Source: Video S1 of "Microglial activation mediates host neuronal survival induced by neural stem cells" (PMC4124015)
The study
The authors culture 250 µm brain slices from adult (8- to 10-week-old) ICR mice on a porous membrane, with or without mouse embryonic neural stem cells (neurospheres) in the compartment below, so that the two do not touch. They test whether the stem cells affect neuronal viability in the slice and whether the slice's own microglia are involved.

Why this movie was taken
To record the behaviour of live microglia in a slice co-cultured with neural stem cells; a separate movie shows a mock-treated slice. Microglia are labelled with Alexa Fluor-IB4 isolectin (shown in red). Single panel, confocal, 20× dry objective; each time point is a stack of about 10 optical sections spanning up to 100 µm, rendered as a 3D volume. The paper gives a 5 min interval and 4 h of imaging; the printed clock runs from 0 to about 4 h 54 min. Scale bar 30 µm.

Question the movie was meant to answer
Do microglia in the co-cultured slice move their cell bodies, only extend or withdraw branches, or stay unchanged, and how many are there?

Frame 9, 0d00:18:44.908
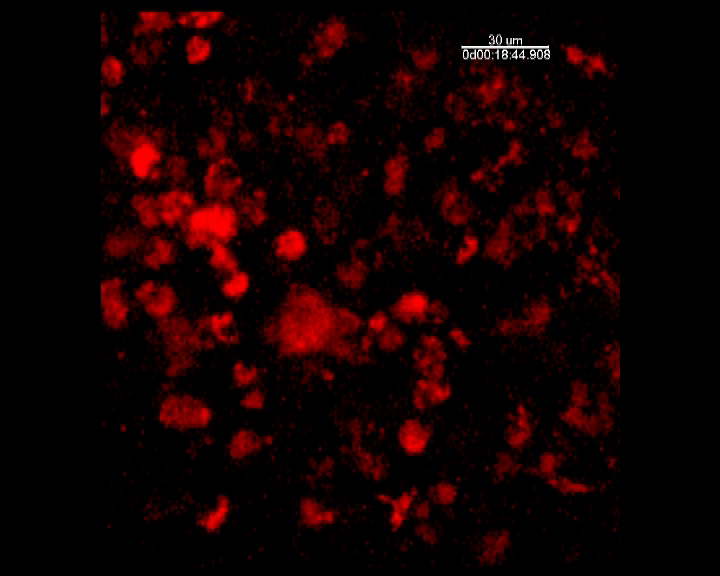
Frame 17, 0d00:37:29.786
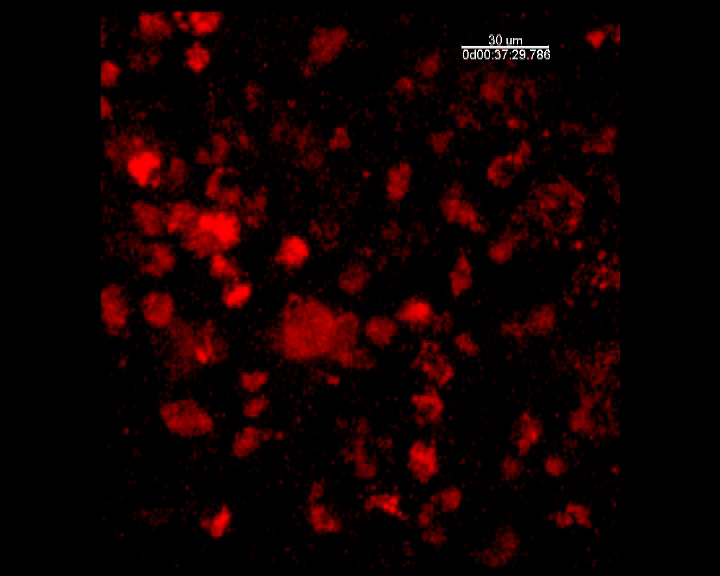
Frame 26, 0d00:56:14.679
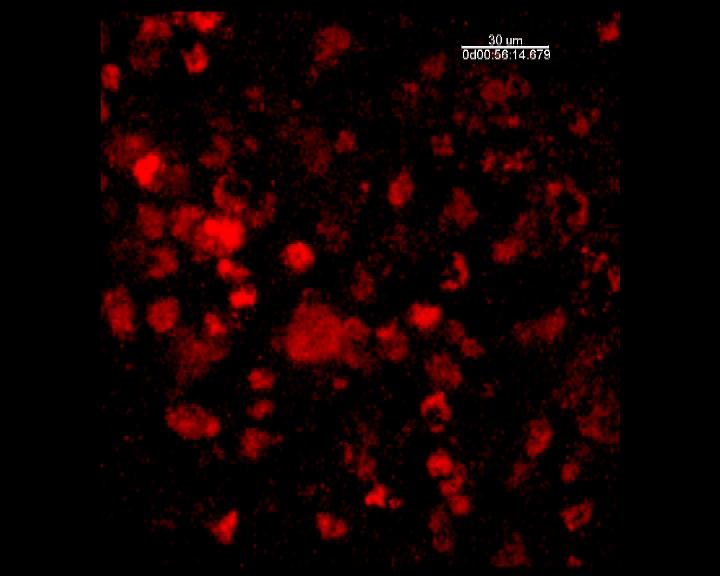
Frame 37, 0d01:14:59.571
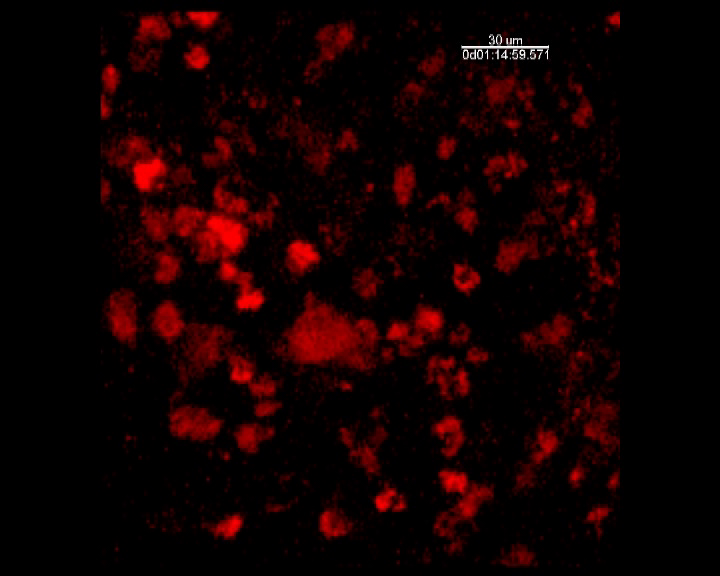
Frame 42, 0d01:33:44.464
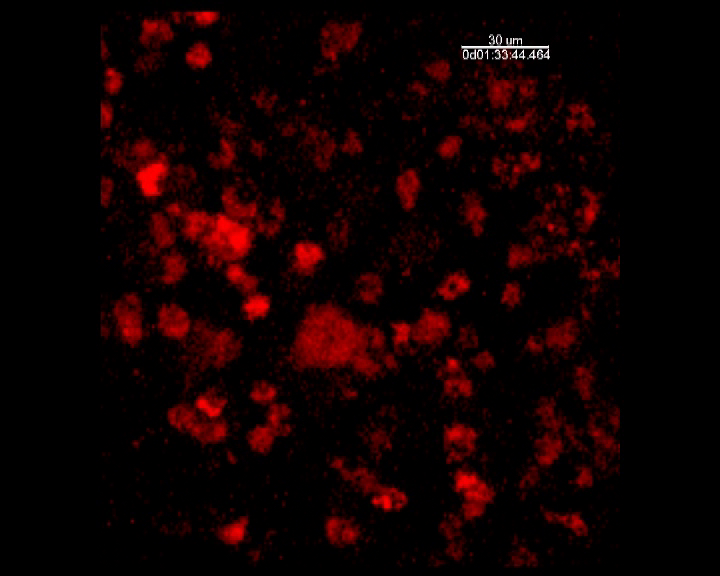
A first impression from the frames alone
A cell that looks fixed is probably moving steadily against the tissue drift. The notes treat this cell mainly as extending and folding its arms in place. In the contact sheets its body stays nearly still in the field, or slips back about 8 µm toward the left, from 19 min to the end. Over the same span the bottom rounded neighbour and the central mass are carried roughly 15-18 µm the other way. The gap to the bottom neighbour falls from about 30 µm to roughly 15 µm. Relative to the tissue the cell has therefore probably travelled 20 µm or more, slowly and mostly one way, while cycling its arms. The inference is a slow, protrusion-heavy, persistent migration mode beside the fast run-and-stop crawler. It also shows that a cell still in the field can be a mover here. Distances are estimates by eye, and identity rests on matching between volumes.

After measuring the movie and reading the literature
A seemingly still microglial cell moves through tissue
One microglial cell that seems to stay put while waving its arms ended about 26-32 µm from where the drifting brain slice would have carried it, most of it in one early burst, so it is probably ordinary microglial movement hidden by drift.

The first reader noticed that a small branched microglial cell low in the field, which seems to stay in place and only move its arms, might be travelling, because the tissue around it is carried the other way. For this one cell the displacement is real. Whether it crawled all the way cannot be proved, because the movie has no depth.

The file holds 21 distinct volumes. From frame 9 to 84 the cell body shifts about 7.4 µm left and 7.6 µm up, while the tissue there shifts 18-20 µm right and 9 µm down by three estimates. Relative to tissue it moved 31-32 µm, or 26 µm against its two bottom neighbours alone. The gap to the rounded neighbour falls from 29 to 14 µm. It is the largest of 42 reliable tracks (median 4.3 µm); the single mock slice has 0 of 40 above 20 µm. Stable size and brightness and steps of at most 5.4 µm make a swap unlikely.

The idea of a slow, steady, arm-driven mode is not supported. About 22 µm comes in the first seven intervals, including 12 µm leftward in the field, which only 1 of 49 tracks did. A pause with a backslip follows. In the last nine intervals the cell is nearly still in the field, and the movement relative to tissue is simply drift. A random-direction test is beaten early (p=0.004) but not after volume 7 (p=0.14), nor in the field frame (p=0.40). The arms do not point to the next step.

In that late window 5 of 41 tracks, this cell included, hold still although drift is expected, while 36 do not. Late anchoring to the dish, or a layer that drifts less, therefore remains possible; neither accounts for the early burst. Speeds are uncertain because the clock jumps 116 min while the tissue moves as in one step.

The paper already defines and counts locomotory microglia. It does not mark this cell in Fig. 3C, and a search for 'drift' returned no correction step. One caution follows: apparent position in the field can mislead both ways. This cell looks merely motile, whereas the thin-arrowed cell that an ambiguous legend groups with large-scale movers stays within 1.2 µm of the tissue in projection. Move-and-pause migration of reactive microglia in slices is known (PMC12782555). What is new is one more instance, hidden by drift.

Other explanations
1) Crawls early, then ANCHORED to something not drifting (the slice lies in a glass-bottomed dish) while tissue slides past: about 0.18. For: field displacement under 2 µm in volumes 11-20; 5 of 41 tracks with expected drift above 6 µm also hold still within 3 µm then, this cell included, with others 122-161 px away. Against: 36 of 41 do not hold still, and the three nearest neighbours (52-105 px, plus one at 92 px) move 8.6-12.2 µm. This does not explain the early 12 µm.

2) Depth-dependent shear, the cell lying in a layer that drifts less: about 0.07. For: the same few still tracks. Against: the early motion opposes the drift.

3) Identity swap: about 0.04. Against: steps up to 5.4 µm only, stable size and brightness. For: a dim neighbour touches it from about volume 7 on.

4) Noise or render error: below 0.01; displacement is seven times the median residual.

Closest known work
NEAREST OPENED: PMC12782555 (passages). Reactive microglia in slices of prion-infected mice move, pause and move on; high mobility means at least 15 µm in 3 h; mean 13-19 µm/h. Same: net 26-32 µm in about 2.8 h nominal (about 9-11 µm/h net), with pauses. Differs: disease model, 20 µm slices, and bodies that follow extended processes (no such link here).

PMC4124015 (source, opened): defines and counts locomotory microglia in this very slice; does not mark this cell.

PMC13365027 (passages): mobile somata in aged slices, and the soma-mobility against process-motility distinction.

PMC3398896 (passages): microglial migration in NMDA-injured slice cultures.

PMC10629543 (abstract only): about 5% of adult cortical microglia mobile in vivo.

LEFT AS NEW: only that this one cell's movement is hidden by drift in this movie.

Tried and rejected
Hand-placed landmarks were offset because the sheet title bar and scaling were not removed; replaced by patch registration and automatic tracks. A check returned nothing and was rerun. Simple trackers for the right column, pair and dim neighbour jumped to other cells and were not used. My earlier statement that all nearby cells drift together was too wide: 5 of 41 tracks hold still in the late window. Arm direction against movement: no relation. Steadiness: failed after volume 7. Clock jump of 116 min: tissue shift across it is about 0.5 µm and patch similarity 0.86, like a single step, so time after it is not trusted.

